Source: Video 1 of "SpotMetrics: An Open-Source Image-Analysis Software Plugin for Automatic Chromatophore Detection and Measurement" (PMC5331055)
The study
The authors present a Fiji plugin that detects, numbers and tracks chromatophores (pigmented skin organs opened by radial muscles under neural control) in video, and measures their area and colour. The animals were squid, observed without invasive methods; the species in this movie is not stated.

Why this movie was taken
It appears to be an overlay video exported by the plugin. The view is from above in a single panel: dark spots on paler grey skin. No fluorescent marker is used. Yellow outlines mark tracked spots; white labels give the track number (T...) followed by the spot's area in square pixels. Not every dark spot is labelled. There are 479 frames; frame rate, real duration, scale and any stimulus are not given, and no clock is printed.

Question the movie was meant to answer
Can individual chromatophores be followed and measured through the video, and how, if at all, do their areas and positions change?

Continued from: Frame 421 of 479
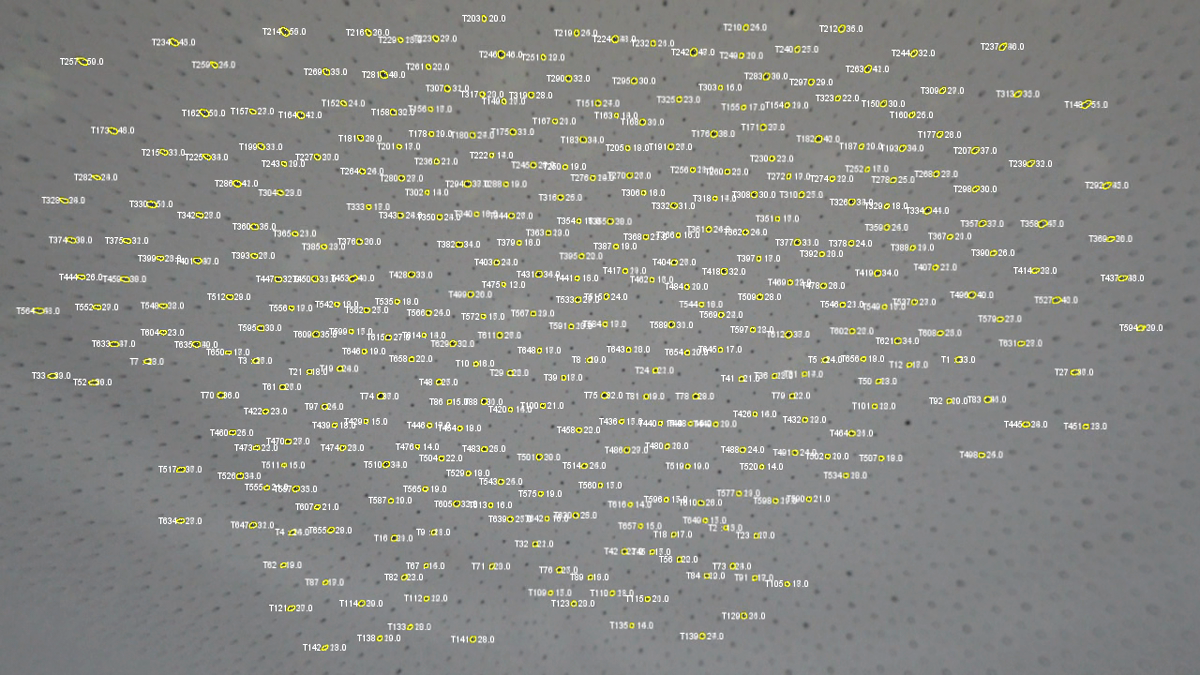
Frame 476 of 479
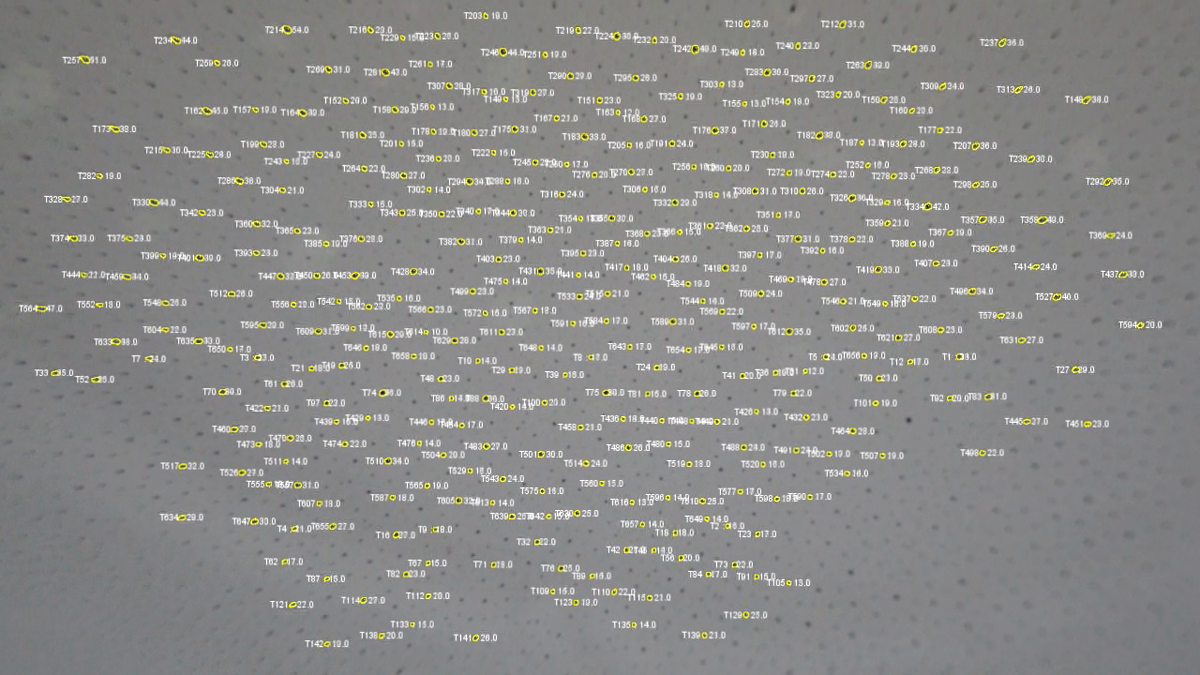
The squid keeps its chromatophores closed to the end of the recording, with no second opening. Most organs waver without a trend until a late, uneven dip, mainly toward the sides: T148 holds near 50 square pixels and then reads 38, T437 goes from 43 to 33 and T27 from 38 to 29. Nearer the middle, T74 rises from 37 to 41 and returns to 36, T428 stays near 34, and T612 rises from 31 to 35.

A last loss of muscle tone could shrink the sacs this way, but T358, beside the falling organs, barely changes (51 to 49), and untracked organs do not fade in step. Outlines tightening on blurred, oblique organs are the likelier cause. T451 rises from 23 to about 33 and drifts back to 23, confirming that its earlier low reading was not slow recoil.

The recording itself ends at about frame 473. In the last three frames the organs slide together because the movie is blending back toward its first image, so that shift is not movement of the animal. Elastic recoil against little motor drive probably still sets the pallor.

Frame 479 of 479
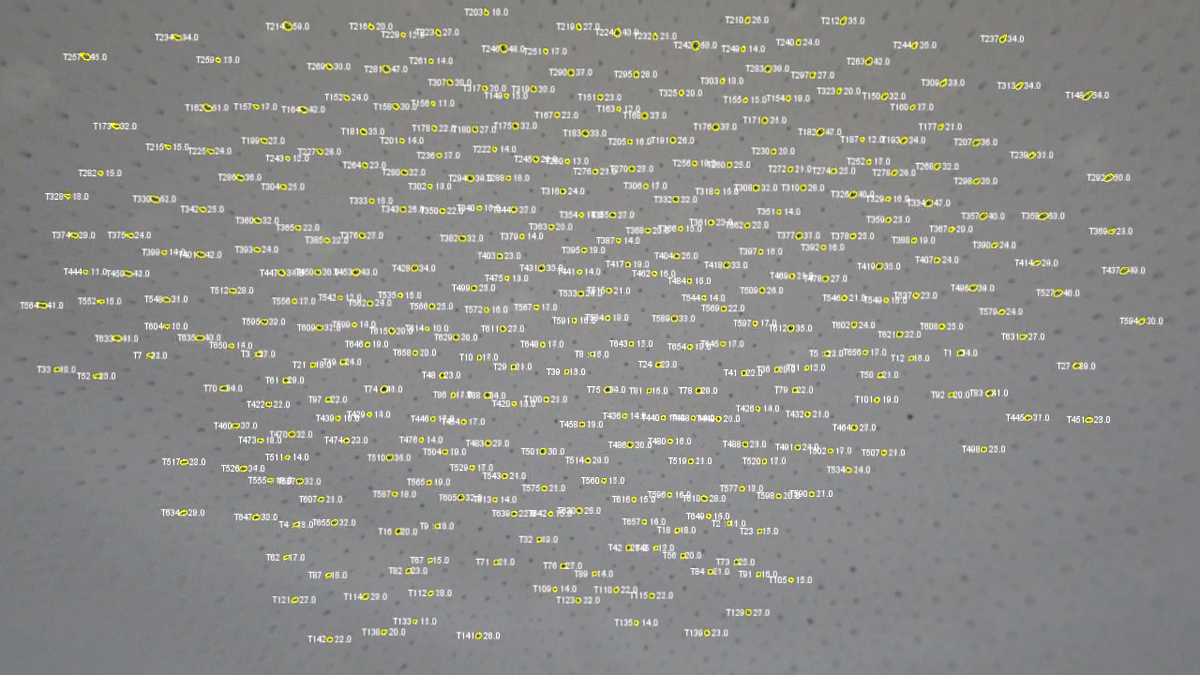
The squid does nothing new here: these last frames blend the final recorded image back into the first, so the movie loops. T437 returning from the low 30s to 49 square pixels, T330 from 44 to 52, T74 from 36 to 41 and T604 from 22 to 16 are all the values of frame 1, and the shared slide of the lattice is the same return. None of it is evidence of renewed muscle activity, and it leaves the late dip in T437 unexplained.

Over the whole recording, the organs kept their spacing while nearly all of them opened and closed together once, with the fin shifting by a few pixels as they did so. That fits a transient motor drive to the radial muscles followed by elastic recoil, although neither nerve nor muscle activity was recorded.

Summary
Each squid chromatophore is a neuromuscular organ. In squid generally, brain motor neurons make radial muscles contract and stretch an elastic pigment sac; when firing stops, the sac recoils. The skin here is fin, and the clip spreads about one second of recording, 60 images some 17 ms apart, over 479 frames by blending. Up to frame 265 the sacs stayed nearly closed, with inconsistent area changes; the slightly larger outlines from frames 255 to 265 came with an even 5% dimming of the whole field, not with pigment spreading. Opening began between frames 265 and 273 and peaked at 297, about 50 to 65 ms later, with the organs still separate discs: T507 rose from 20 (frame 255) to 101 square pixels, and T428 from 33 to 96. Closure followed at once. About half of the added darkness was gone within 30 ms, about a tenth remained by frame 337, and a faint tail lasted beyond 395. There was no second opening. The recording ends at about frame 473; the last frames blend back to frame 1.

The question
Individual chromatophores can be followed and measured, clearly so for the main event. All the outlined organs could be followed through almost every recorded image. Areas of 52 labelled organs rose about 3.5-fold at the median and returned near rest; T507 went from 20 to 101 to 19. Positions changed by shared shifts of up to about ten pixels, while spacing stayed within about 1.5%, so the fin moved slightly but organs neither migrated nor were separated by stretching skin. Precision is weaker at rest: areas scatter by several square pixels, outlines respond to lighting, and those near the edges are unreliable. The time course resembles light-flash responses of fin chromatophores in *Doryteuthis pealeii*, which peaked about 67 ms after they began (PMC8250766). Scale, species, stimulus and nerve activity are not given, so true size and cause remain open.

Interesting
1. Gain differs even between neighbours. T450 grew from 24 to 148 square pixels while T453, beside it on equally well-focused skin, went only from 35 to 53 and stayed there until the others had closed. Across the patch, resting area hardly predicted peak area. Innervation, age or pigment class could differ. Confidence is moderate for the pair, low for the cause; repeated openings and stimulation of single motor nerves would test it.

2. Opening was nearly synchronous, with no sharp front: at frame 281 organs on one side had made 58% of their opening and those on the other 45%, a lag of well under one recorded image. Closure was slower and had a tail, and redder organs lagged darker ones. That could mean slower muscles in one pigment class, or only differences in focus and depth. I am fairly sure of the pattern, not the mechanism; high-speed imaging with colour classification and nerve recording would separate these.

3. The field dimmed one to three recorded images before the pigment began to spread. This may mark a stimulus, perhaps a light flash whose images were removed, since the same laboratory left flash images out of its later analysis (PMC8250766). It could equally be an exposure change. Confidence is low; the unedited recording with a stimulus marker would settle it.

